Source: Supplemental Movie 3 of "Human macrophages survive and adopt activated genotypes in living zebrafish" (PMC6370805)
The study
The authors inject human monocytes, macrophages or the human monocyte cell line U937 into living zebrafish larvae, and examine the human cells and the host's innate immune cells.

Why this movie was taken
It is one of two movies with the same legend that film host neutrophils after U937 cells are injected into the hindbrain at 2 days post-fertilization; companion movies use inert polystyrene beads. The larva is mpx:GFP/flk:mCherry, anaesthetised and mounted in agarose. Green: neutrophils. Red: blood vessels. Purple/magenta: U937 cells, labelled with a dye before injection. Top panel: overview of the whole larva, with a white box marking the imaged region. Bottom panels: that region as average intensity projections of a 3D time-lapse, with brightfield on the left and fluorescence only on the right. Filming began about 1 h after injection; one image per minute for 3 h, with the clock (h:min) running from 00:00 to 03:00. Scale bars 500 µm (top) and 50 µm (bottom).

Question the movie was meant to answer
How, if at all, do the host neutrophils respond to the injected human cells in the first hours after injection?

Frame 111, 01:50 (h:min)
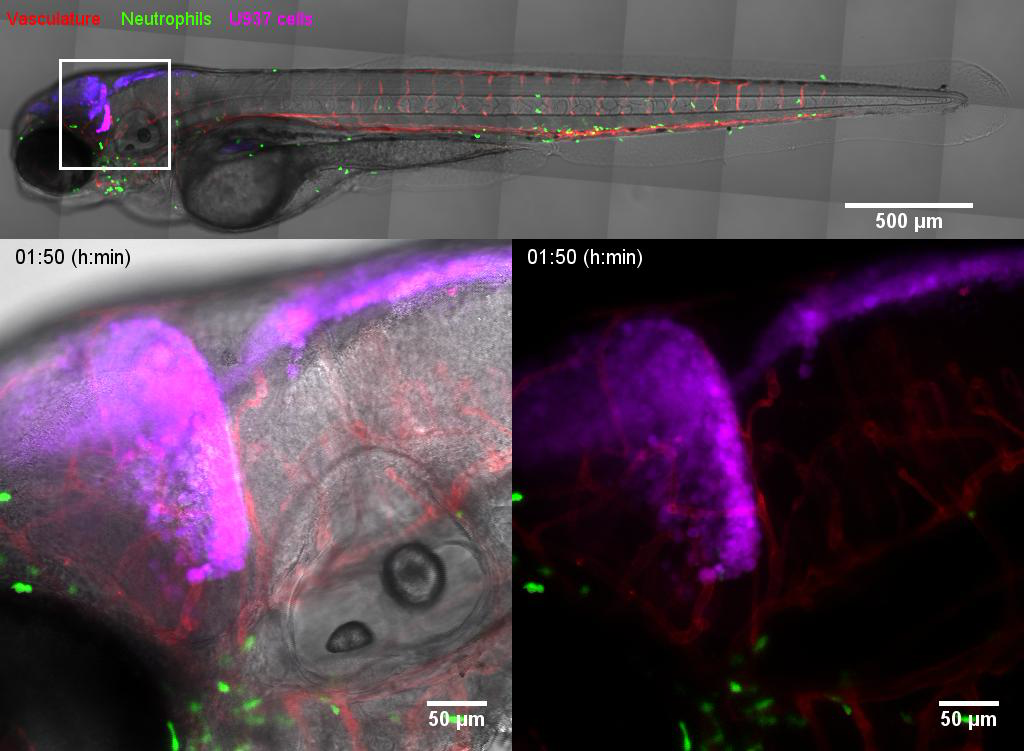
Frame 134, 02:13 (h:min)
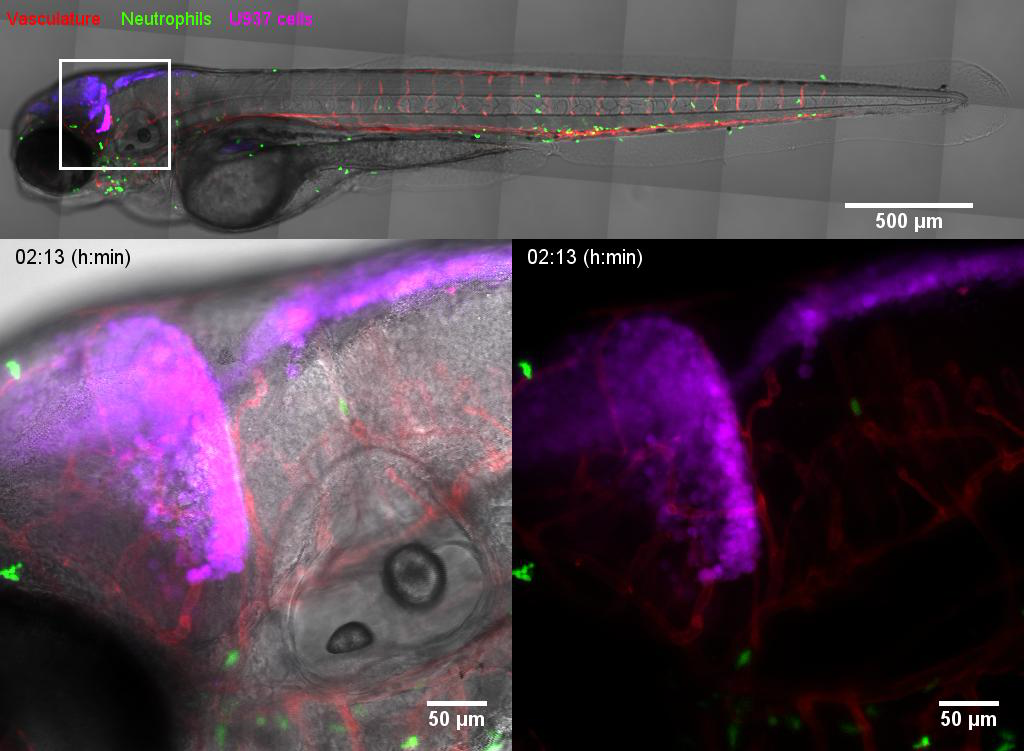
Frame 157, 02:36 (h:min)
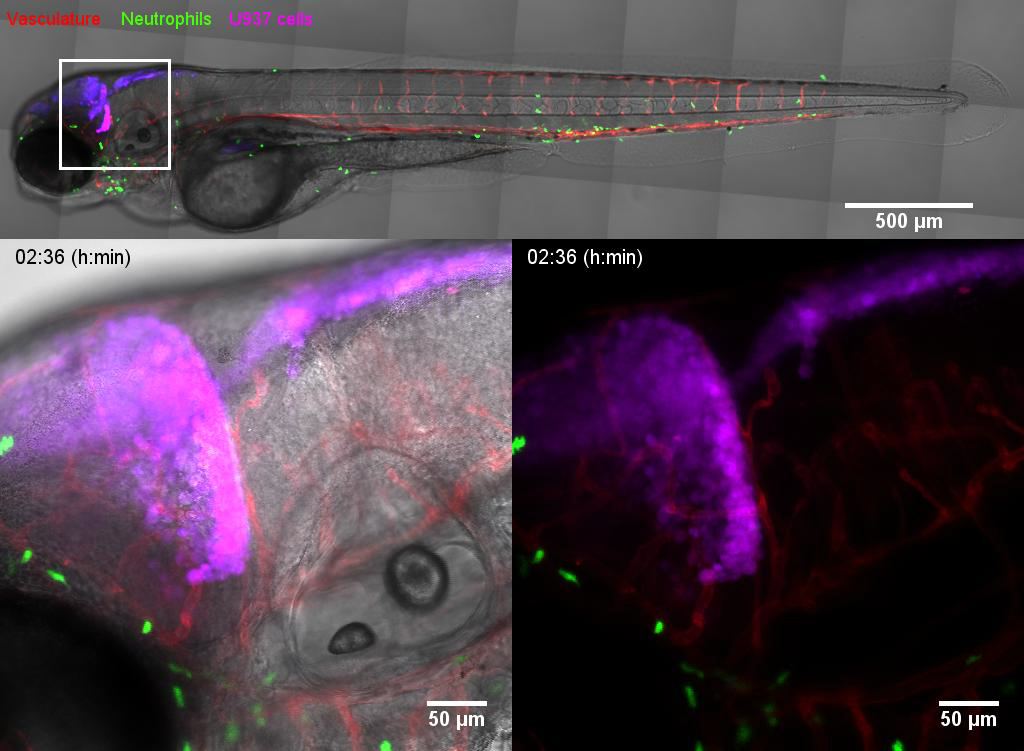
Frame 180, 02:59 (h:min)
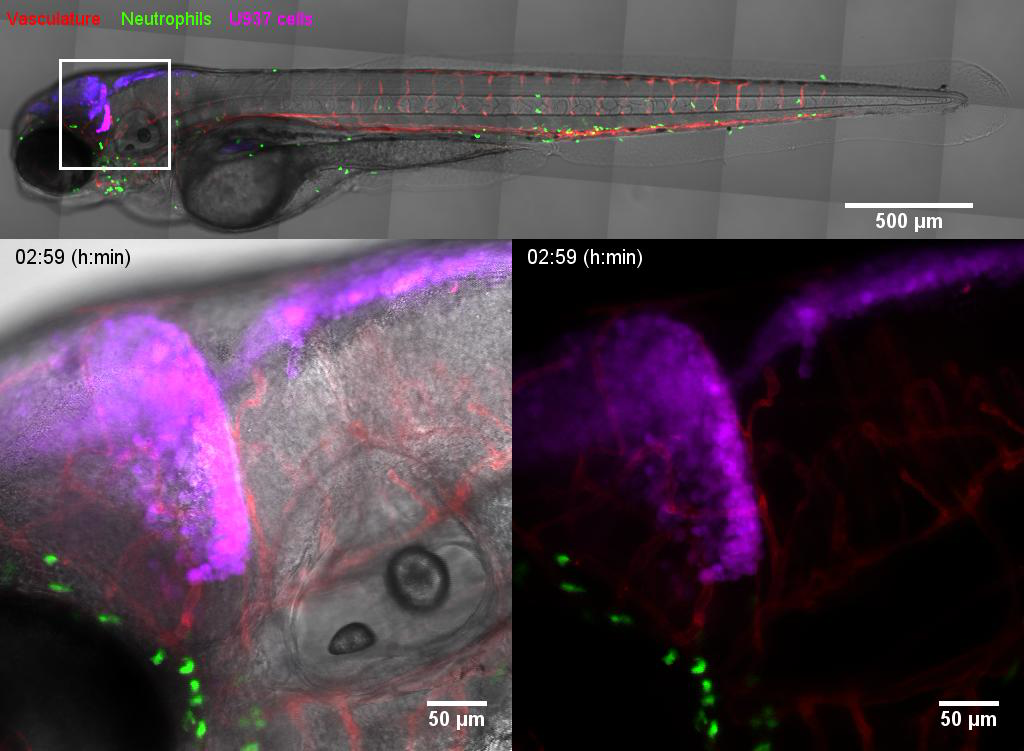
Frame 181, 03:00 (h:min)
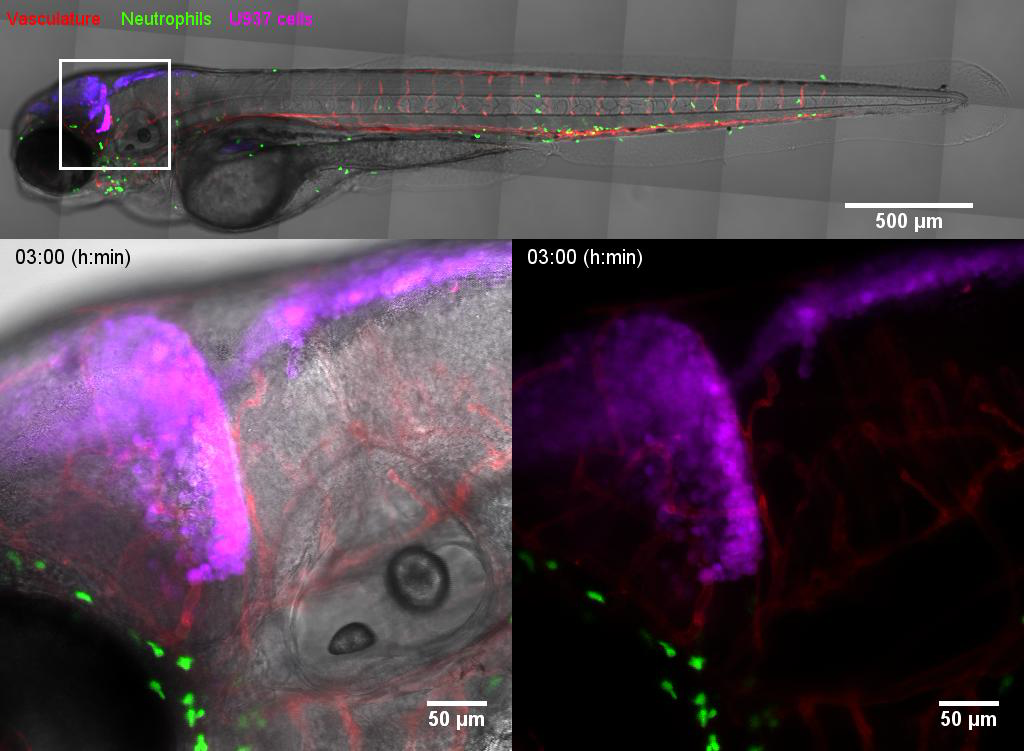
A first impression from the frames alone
Neutrophils line up in a transient single file along the eye that skirts the graft. Seen: by 02:55 about eight neutrophils form one spaced line around the eye, and the line persists to 03:00 with no cell turning into the U937 mass. Many are small and compact, unlike the branched or stretched cells seen alone in the brain earlier. Known: neutrophils can follow confined tissue tracks and can relay attractant signals. Inference: a narrow perivascular or periocular space, leader-follower behaviour, or crawling inside a vessel could each give a file. The measured steps (about 25–30 µm/min if the matches are right) look too slow for free blood flow. The background does not predict collective order beside the target rather than on it.

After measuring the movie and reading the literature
Neutrophils crowd a narrow route around the eye
Near the end of this film of one larva, about eight host neutrophils lie along the edge of the eye, a place other neutrophils had already crossed in both directions, so the line is more likely crowding on a narrow route than an organised column avoiding the graft, though this was not tested in uninjected fish.

Host neutrophils in this larva do form a line along the eye late in the film. The clearest moment is frame 176, with nine peaks over about 147 µm of the rim. No cell in the line came closer than about 50 µm to the graft in frames 170-181.

What is missing comes first. There is no uninjected movie, depth is lost in projection, and one frame a minute cannot follow cells whose spacing is close to their step. The uninjected still in Fig. 6b shows few cells on the rim. So cause and mechanism are untested, and everything below concerns one larva.

The line is neither unique nor very orderly. The rim was also crowded at frames 95-103, with up to eight peaks, and less so at 152-154. Single cells crossed it in both directions at other times. Of 47 burst positions, 46 fell within 10 µm of a place used before frame 165, though dense sampling of a narrow band makes much of that inevitable and no null was run. Cells in the crowd were spread across the route about as widely as at other times (SD 9.2 against 9.5-11.6 µm). Spacing was unusually even in 1 of 19 frames tested. In the last crowd, unambiguous steps were balanced, 13 one way and 12 the other.

Some measurements point the other way. The first crowd had a net rostral drift with forced linking. Occupancy is bursty, rows exceeded a shuffled null in this movie, and the mean position of cells shifted several micrometres towards the eye during the film. Shared recruitment or brief following is therefore possible.

The most likely reading, about 70%, is that neutrophils use a narrow space beside the eye and the line appears when many are there together. That it lies outside vessels is inferred from projected offsets, which overlap the vessel at the rear.

Avoidance of the graft is not shown. Neutrophils overlapped its footprint early, and one cell left the earlier line, passed 23-45 µm from the graft and went on. None was counted inside after frame 120. The companion movies barely include the eye and show no matching line.

The paper reports no aggregation around cells or beads. Its Fig. 6f shows neutrophils around the eye a day after macrophage injection, without comment. Tissue architecture guiding neutrophils is known; only the place and its bursts remain new.

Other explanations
Shared recruitment or leader-follower / attractant relay: 14%. For: bursts, one evenly spaced frame (176), net rostral drift in the first crowd. Against: balanced directions in the last crowd, clumped spacing in most of its frames, no target cluster. Not testable at 1 frame/min; no signalling was blocked.

Crawling inside a vessel: 8%. For: a labelled vessel runs along the rim and overlaps cells at the rear. Against: mean offset elsewhere, both directions, cells side by side. An unlabelled vessel or lymphatic is not excluded.

Active avoidance of the graft: 3%. For: no rim cell came within about 50 µm in frames 170-181, and none was counted in the graft footprint after frame 120. Against: neutrophils overlapped the footprint early (0.43-0.5 per frame in frames 1-60); the rim was used throughout.

Projection or depth artefact as the whole cause: 5%. Dim cells fade in and out at the rim; a partial contribution is likely, its size unknown.

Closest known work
Nearest opened: PMC12889812 (passages): larval zebrafish neutrophils take paths set by epithelial architecture. Same principle; different tissue (epidermis), no eye route. Left as new: only the place (eye rim) and its bursts of occupancy, in one larva.

PMC6370805 (source; passages, Figs 1 and 6 opened): neutrophils along the eye are visible in Fig. 6f, not discussed; no dynamics of the route.

PMC12140350 (passages): pioneer cells open a confined path and trailing cells move faster, in vitro; skin-cell deformation compared in vivo. Trailing is not demonstrated here.

PMC7372224 (passages): patrolling switches to LTB4-dependent swarming at zebrafish wounds. Differs: clusters at a target.

PMC7237890 (abstract only): T cells follow perivascular pathways in spleen; different cell and organ.

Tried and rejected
Straight-line detector with a position-shuffled null. Frames with 5 or more in a row: main 2.2% (null 0%, branchial area excluded), Movie 4 12.7% (null 19%), Movie 5 7.9% (null 10.2%), Movie 6 2.1% (null 1.7%). The excess in the main movie goes with the crowds; the null draws from all positions, not rim positions, so it cannot separate crowding from ordering.

Forced nearest-assignment tracking: ambiguous at 1 min. The unambiguous subset is biased to slow steps, so its medians (2.8-4.5 µm/min) are not quoted as true speeds.

Circle fit to the eye: residual 7.5 px, replaced by the traced rim. Rim peaks may include a split cell, or branchial cells at the rear end of the arc. Not run: a null for path reuse.

